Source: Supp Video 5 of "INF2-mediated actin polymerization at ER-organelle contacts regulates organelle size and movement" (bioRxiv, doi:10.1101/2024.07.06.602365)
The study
The authors image live human U2OS cells by Airyscan confocal microscopy and change INF2 activity, to test what actin assembled by INF2 does to endosomes, lysosomes and mitochondria. INF2 has an ER-anchored isoform (INF2-ER) and a cytosolic one (INF2-Cyto).

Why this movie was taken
It is the lysosome part of a comparison of organelle movement. Only the lysosome marker LAMP1-mCherry is shown, in greyscale. Five panels, one per condition. Top row: control (wild-type); INF2-ER KO (ER isoform knocked out by CRISPR); INF2-ER KO + GFP-tagged INF2-ER. Bottom row: INF2-ER KO + GFP-tagged INF2-ER(K792A), a point mutant that cannot polymerise actin effectively; INF2-ER KO + GFP-tagged INF2-Cyto; and an empty panel holding the clock. The GFP signal is not shown. The printed clock runs from 0 to 354 s over 60 frames, about 6 s apart. Scale bar 10 µm.

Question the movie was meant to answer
Does lysosome movement differ between control cells, cells lacking INF2-ER, and knock-out cells given each INF2 construct, and if so how?

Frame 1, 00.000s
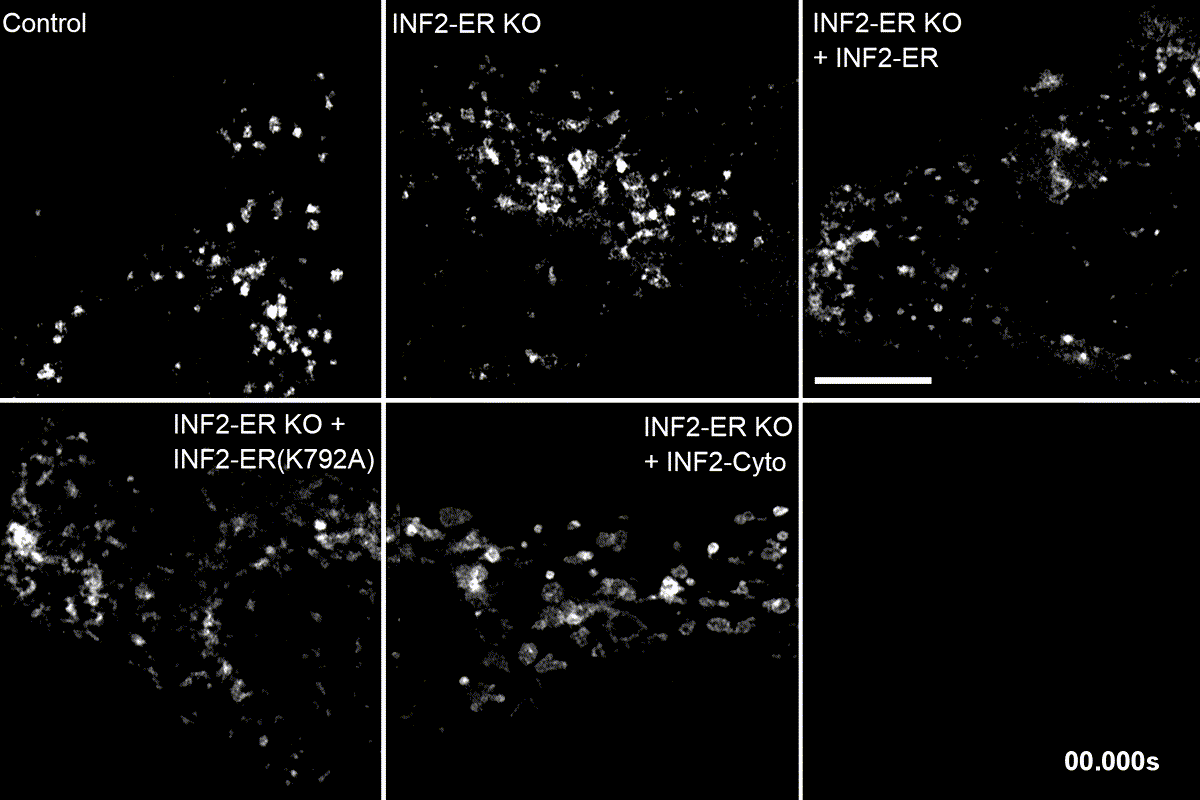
Lysosomes in these U2OS cells are LAMP1-bearing, acidic degradative compartments. Kinesins and dynein carry them along microtubules in bursts, separated by pauses when they are tethered or confined. ER contacts many lysosomes, and actin can push, anchor or cage them. INF2 is a formin that nucleates and elongates actin filaments, and its ER-anchored isoform could build them at ER–organelle contacts. The panels therefore ask whether lysosome movement depends on INF2-ER, on its actin assembly (K792A) and on its ER anchor (INF2-Cyto).

At time zero, control lysosomes are mostly compact, separate bodies around a dark oval, probably the nucleus, with a denser cluster on one side. The knockout cell has a crowded central cluster with scattered outliers, some of them hollow profiles of about 1–2 µm, and the INF2-ER cell holds both small puncta and hazier patches. In the K792A cell LAMP1 marks fainter, irregular, partly elongated profiles, perhaps tubules or touching lysosomes. The INF2-Cyto cell has many LAMP1 rings around dark lumens, about 1.5–3 µm across, so the limiting membrane is resolved and these lysosomes are swollen relative to control. Because hollow lysosomes also occur in the knockout, INF2-Cyto need not be the only cause; overexpression or cell-to-cell variation could contribute, since each condition shows only a small field. One frame says nothing yet about motility.

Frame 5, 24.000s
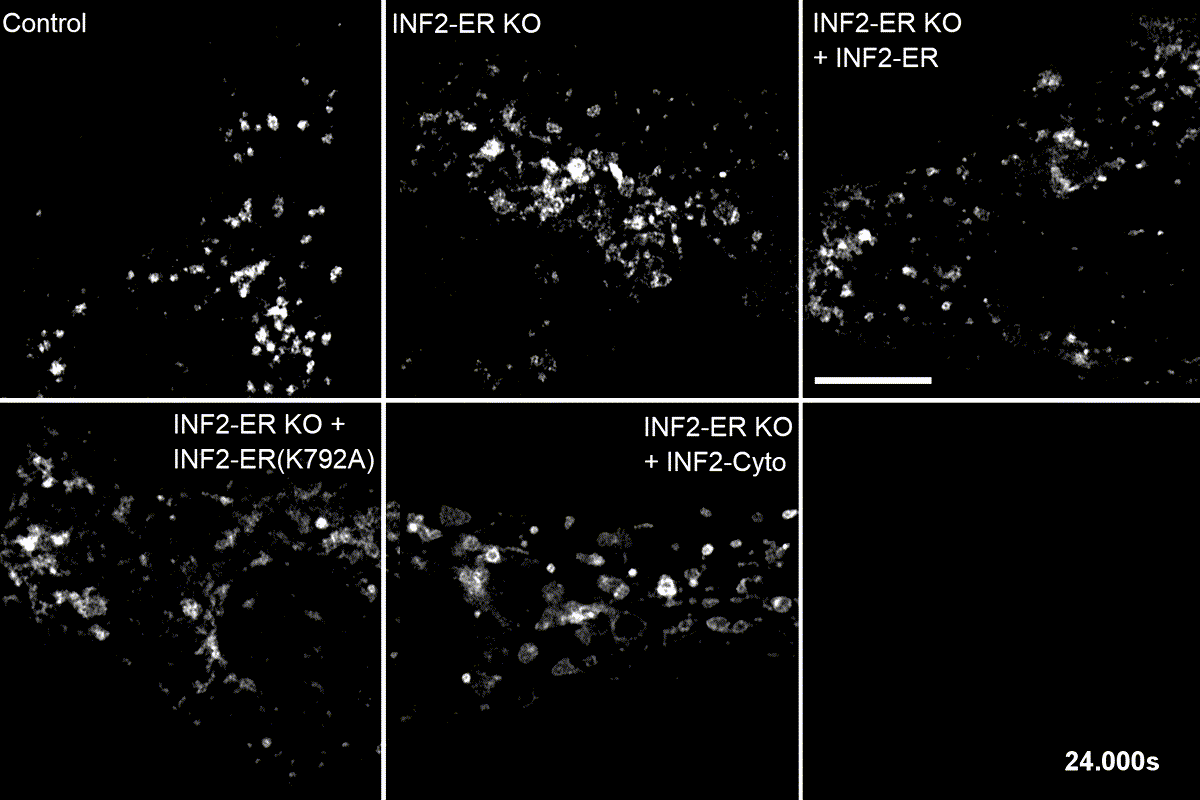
Lysosomes are already behaving differently across the conditions after 24 s. In the control cell nearly every LAMP1 body can be matched to itself and has shifted by about 1 µm or less, with a typical step of only 0.2 µm per 6 s, so most are probably paused, tethered or confined. Knockout lysosomes reshuffle more within their cluster, with steps about twice as long, and individual outliers are hard to follow. The K792A cell changes most, stepping about 0.4 µm: an arc of lysosomes in its left-hand group breaks up within about 12 s and regroups into clumps. Its irregular profiles also change shape in every frame, so motion during the scan may explain some of the elongation noted earlier.

With INF2-ER restored, many bodies hold their places, although the hazy patches rearrange. With INF2-Cyto the large rings barely move, yet thin LAMP1 strands come and go along the cell's lower edge, one about 5 µm long at 18 s, so tubules or fast carriers still run there. Actin built by INF2 may therefore restrain lysosomes, with the ER anchor perhaps dispensable. However, swollen lysosomes may also meet more drag, and six-second sampling makes fast runs difficult to track.

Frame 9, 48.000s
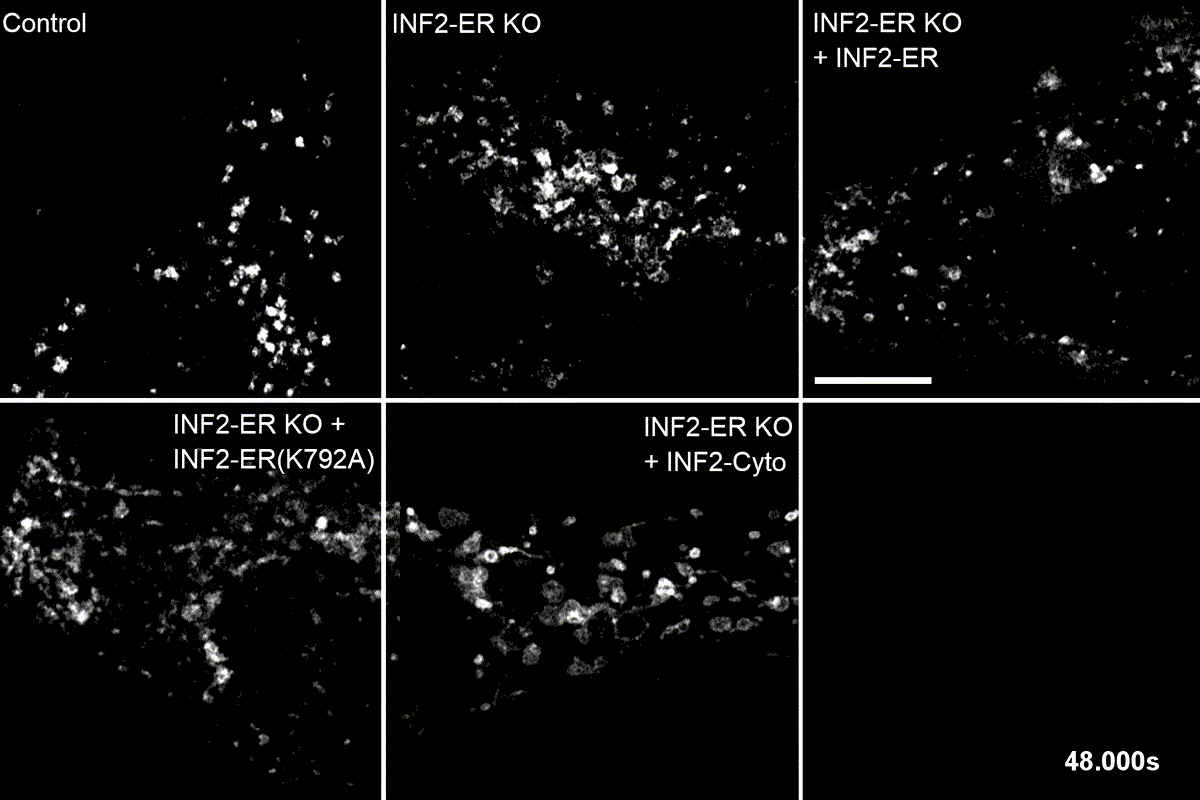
Control lysosomes are not simply parked. Three separate bodies beside the dark oval, first spread over about 5 µm, draw together stepwise into one tight group, so my earlier limit of about 1 µm understated their range. Most neighbours still only shuffle locally, as expected if motor-driven moves punctuate long pauses.

The knockout cluster again rearranges widely. In the K792A cell, bright clumps on the left loosen and a thin file of LAMP1 membrane about 5 µm long is present at 48 s. It could be a tubule, lysosomes queued on a microtubule or a run smeared during the scan. Even here a rounded body and a strand beside the dark oval persist, so mobility is uneven within the cell.

With INF2-ER restored, bright lysosomes gather beside a hazy patch that stays put. In the INF2-Cyto cell the swollen rings hold position, but thin LAMP1 extensions lie beside some, probably tubules drawn out by motors. Restraint by INF2-built actin remains plausible, but not immobility.

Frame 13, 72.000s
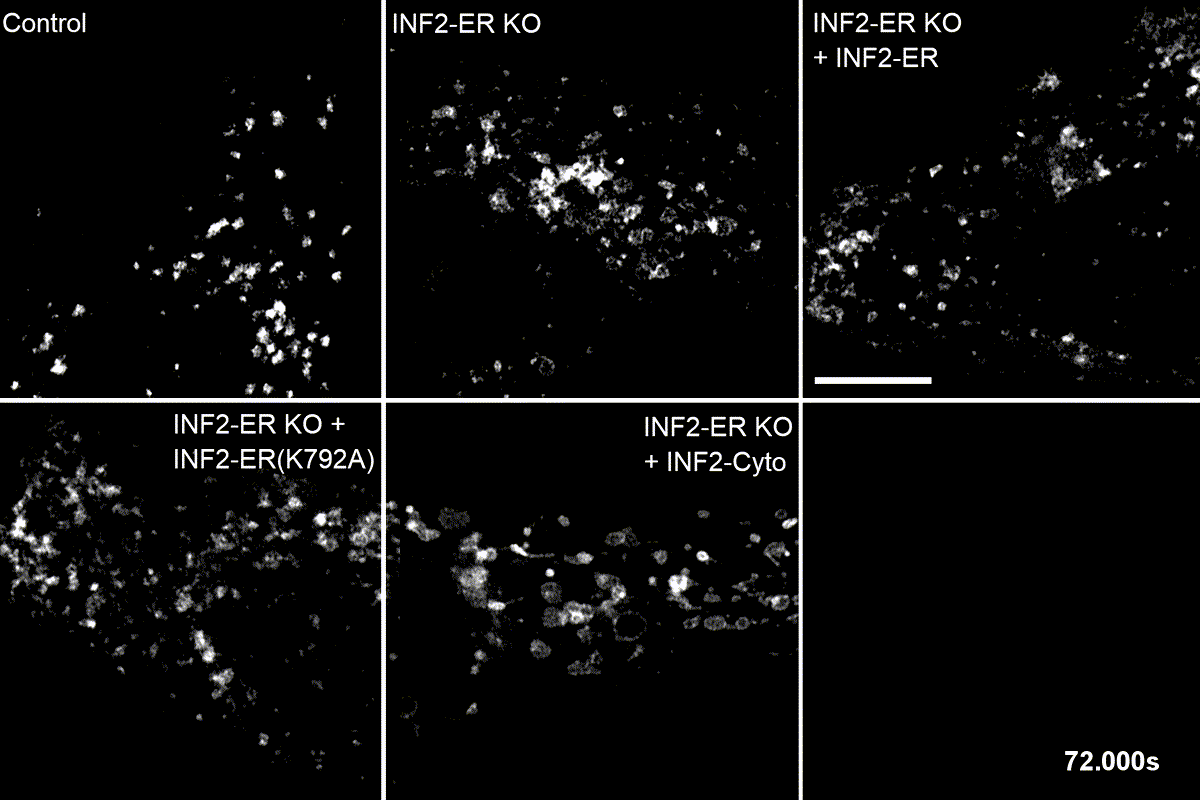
Lysosomes in the K792A cell keep remodelling fastest. The thin LAMP1 file seen at 48 s is gone six seconds later, another strand several micrometres long spans the area above the dark oval at 66 s, and that too is gone by 72 s. Such short lifetimes suit motor-pulled tubules or passing lysosomes better than stable tubules, though scan smear remains possible. The left-hand group meanwhile opens into separate bodies.

Control lysosomes also exchange neighbours, but more slowly: the group of three has loosened by 60 s, with one body back about 1.5 µm from the other two, while a second clump nearby drifts about 2 µm toward them and stretches to nearly 4 µm. Clustering is therefore reversible, probably reflecting brief contacts rather than fusion.

In the knockout, the central core condenses while its outskirts reshuffle. With INF2-ER, the hazy patch persists while a bright lysosome beside it fades or leaves. The largest INF2-Cyto ring holds its place, but a bright swollen body shifts by roughly 1 µm and an extension persists nearby, so I overstated the immobility of swollen lysosomes. The contrast fits INF2-dependent actin restraint, without proving it.

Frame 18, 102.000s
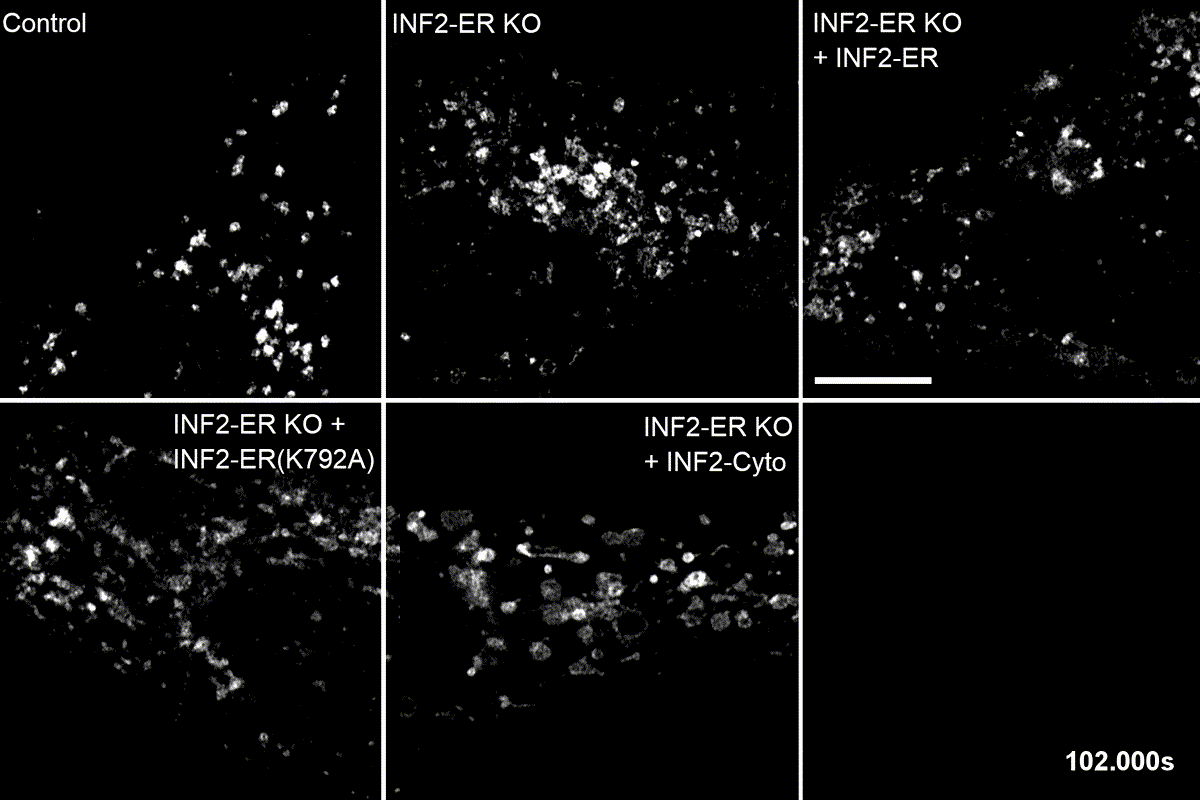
Lysosomal transport now shows two modes in the INF2-Cyto cell: most swollen bodies stay in place while thin carriers travel. Along the cell's lower edge, an elongated LAMP1 profile appears at about 84 s and a similar one lies successively farther along through 102 s, passing a stationary punctum on the way. If it is the same carrier, its leading end covered roughly 10 µm at about 0.6 µm/s, as expected for microtubule motors. The extension from the bright upper body lengthens to about 5 µm, reaching a neighbour. Its persistence over several frames favours a real tubule over scan smear, although contact does not show fusion.

In the K792A cell, the left-hand group thins and regroups, while lysosomes near the dark oval spread into an uneven chain. The knockout core loosens into distinct rounded bodies, reversing its earlier condensation, and a file of LAMP1 about 4–5 µm long appears outside the cluster by 96 s, either a tubule or queued lysosomes. The control's stretched clump draws back into a compact body and ends about 2.4 µm closer to the loosened trio, whereas several INF2-ER bodies hold within about 1 µm. Any INF2-dependent restraint therefore seems to limit local wandering without preventing long-range runs.

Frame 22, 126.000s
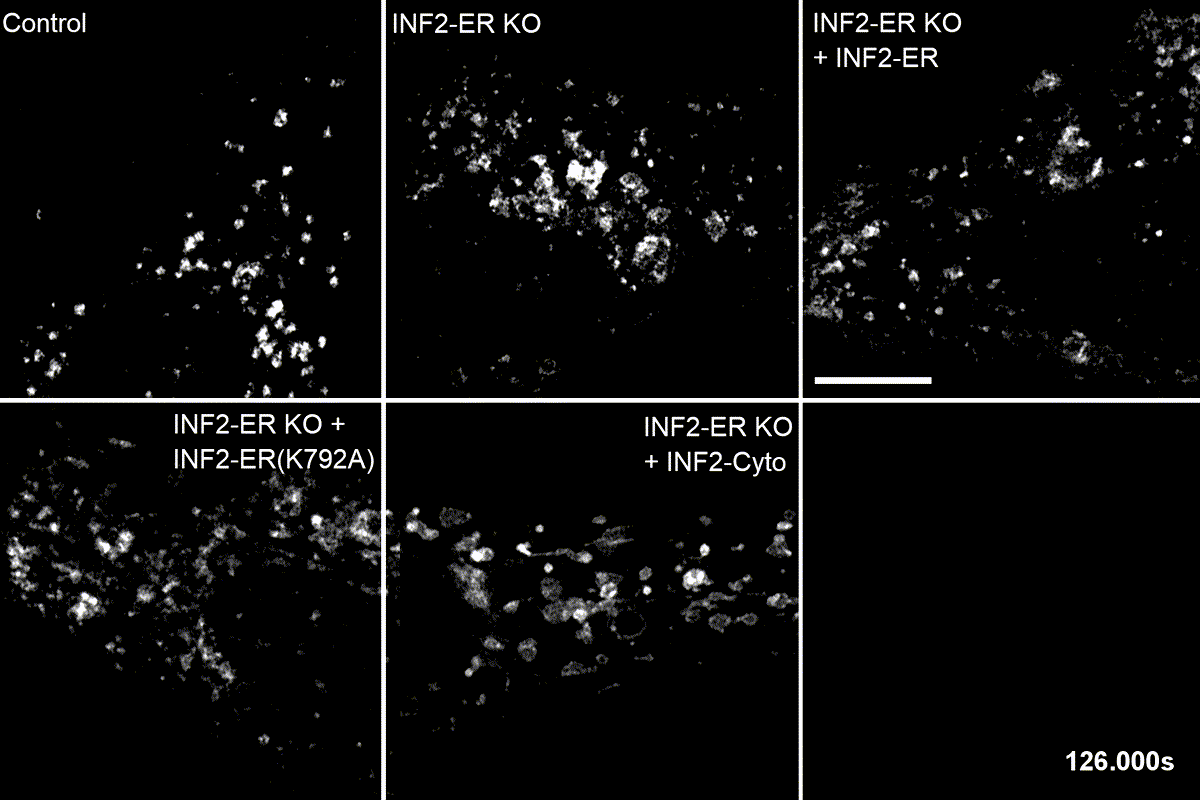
Lysosomes in the knockout cell now assemble into a larger structure. Beside the main core, a loose lobe gains a bright LAMP1 edge at about 114 s, thickens, and by 126 s is a rounded, uneven body 3–4 µm across. Converging lysosomes, perhaps around a vacuole, could produce this, but one optical plane cannot distinguish docking from fusion. The core also recondenses, so its loosening was temporary. The file outside the cluster changes shape but persists throughout, so it is not a one-frame smear, and some knockout membranes hold their site.

In the K792A cell, the chain breaks up by about 114 s except for its lower part, which still runs along the dark oval at 126 s, while left-hand lysosomes regroup into a new clump. A curved strand above them is longest at 108 s and has shrunk to a short rod by 120 s, as a retracting tubule or a dispersing file would.

Control lysosomes mostly retain their arrangement, with local shifts. With INF2-ER, small bodies below the hazy patch hold while lysosomes around it rearrange. With INF2-Cyto, the largest ring and the tubule-like extension persist, although a compact body nearby moves about 1.5 µm. Greater turnover without effective ER-bound INF2 remains consistent with lost actin restraint, but knockout clustering shows that freer movement need not mean dispersal.

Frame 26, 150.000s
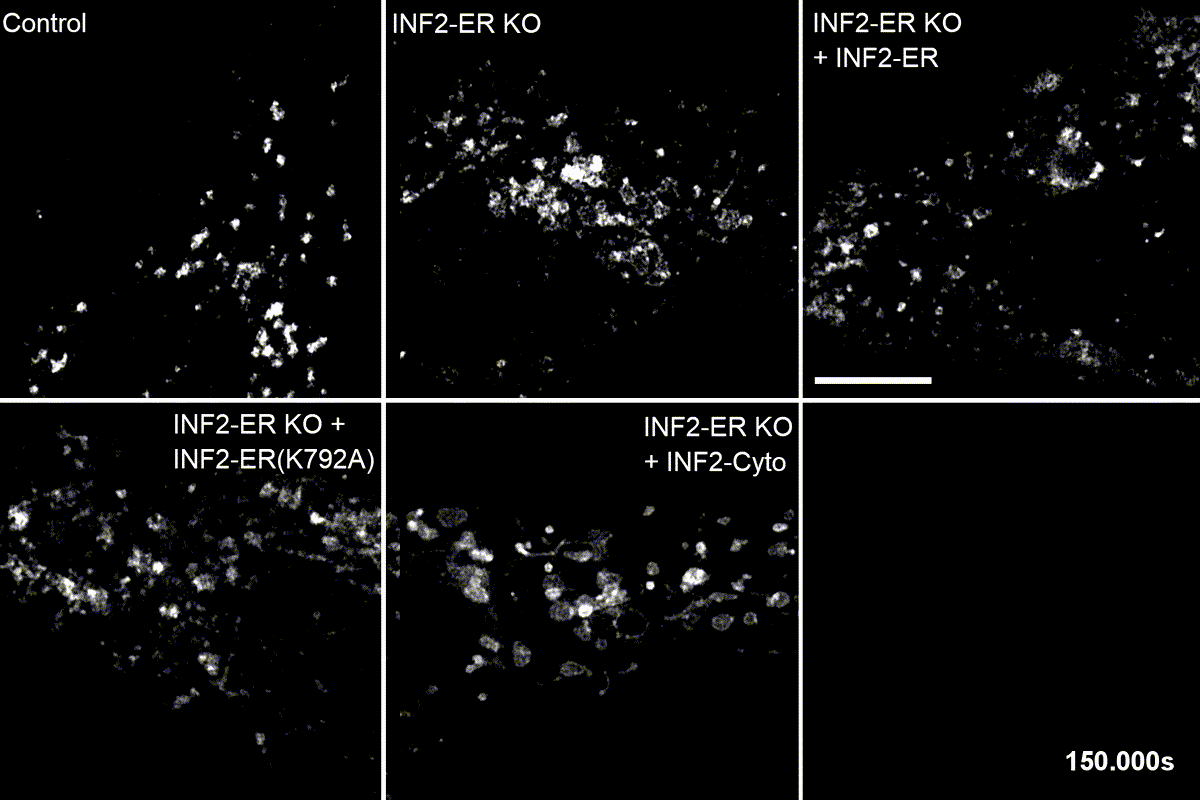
The knockout's large lysosomal assembly is coming apart, so the cell gathers and releases these organelles reversibly. The rounded body beside the main core loses its compact, bright LAMP1 patch by about 138 s and is a loose, lacy outline by 150 s. This favours transient docking over the stable fusion I left open, although loss from the optical plane could contribute. The file outside the cluster still persists, brightening at its outer end.

The K792A cell again reorganises most. Its left-hand lysosomes separate and re-form into an oblique band, while the file descending along the dark oval breaks into patches. The scrambling also has a net direction: the far left of this region held about 70% of its LAMP1 signal at the start and now holds under half, as lysosomes spread toward the presumed nucleus. Thin LAMP1 strands along the oval's upper rim recur on similar paths throughout the interval, suggesting tubules or repeated traffic on shared microtubules; not every strand is a one-frame smear.

Control lysosomes mostly keep their neighbours despite local shifts, and the INF2-ER cell retains its hazy patch. With INF2-Cyto, the largest ring and upper extension persist while nearby swollen bodies regroup. Active assembly by INF2 probably stabilises lysosomal neighbourhoods, but the swelling complicates the INF2-Cyto comparison.

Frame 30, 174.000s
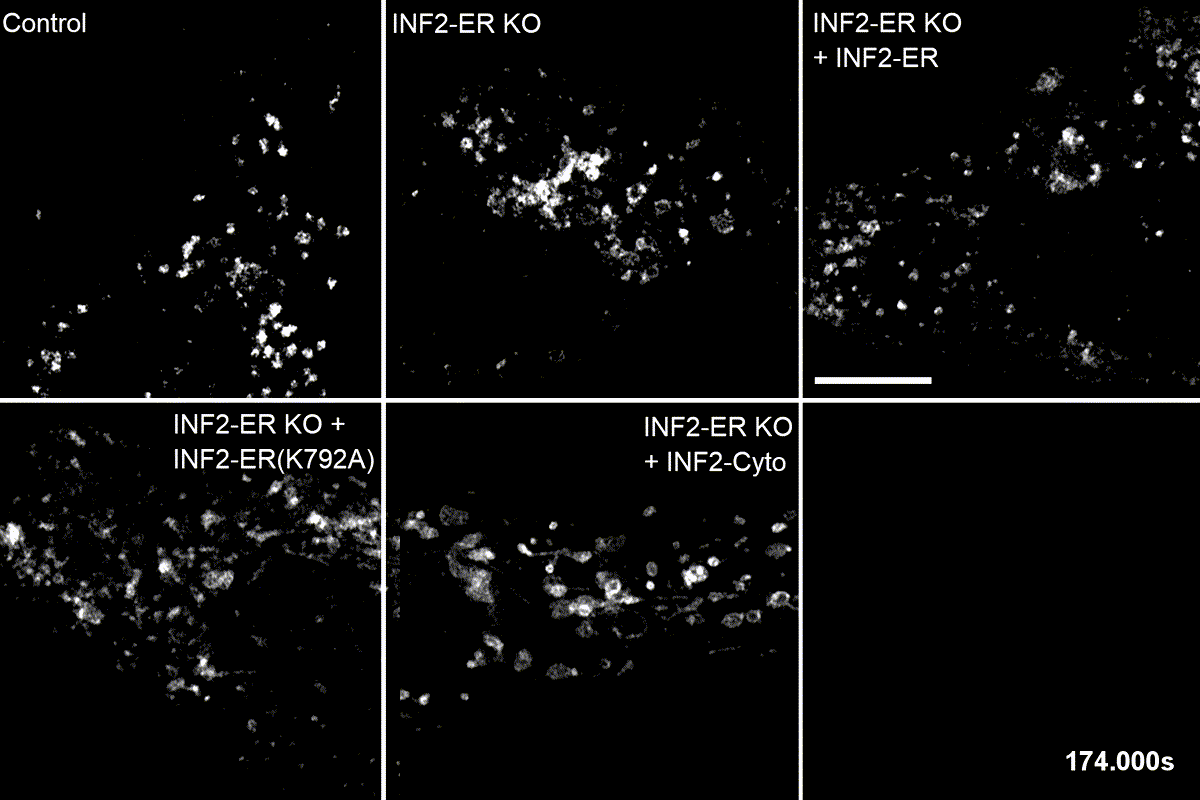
Lysosomes in the K792A cell are not all freed equally. The left-hand band breaks up within about 12 s and its small members keep redistributing, yet one bright body in the midst of this stays within roughly 1 µm for the whole interval, and another beneath it barely moves. Tethers such as ER contacts or stalled motors probably hold these few without INF2-built actin; in other U2OS cells the ER protein SNX19 tethers endolysosomes and slows them (PMC8316374).

The knockout continues dismantling its lacy assembly into smaller bodies, several with dark lumens, supporting reversible docking. Its outlying file shortens toward its outer end at 162 s and is gone by 168 s after more than a minute, having retracted, dispersed or left the field. Meanwhile the core joins into a continuous oblique band.

Control lysosomes mostly shift locally, though one compact group loosens by 174 s. In the INF2-ER cell the hazy patch persists while a bright lysosome nearer the left-hand group dims. With INF2-Cyto, the tubule-like link lasts, a thin strand near the lower edge recurs from about 162 s, and the largest ring keeps its place although part of its rim dims. INF2 activity therefore seems to change what fraction of lysosomes wander, rather than acting as their only tether.

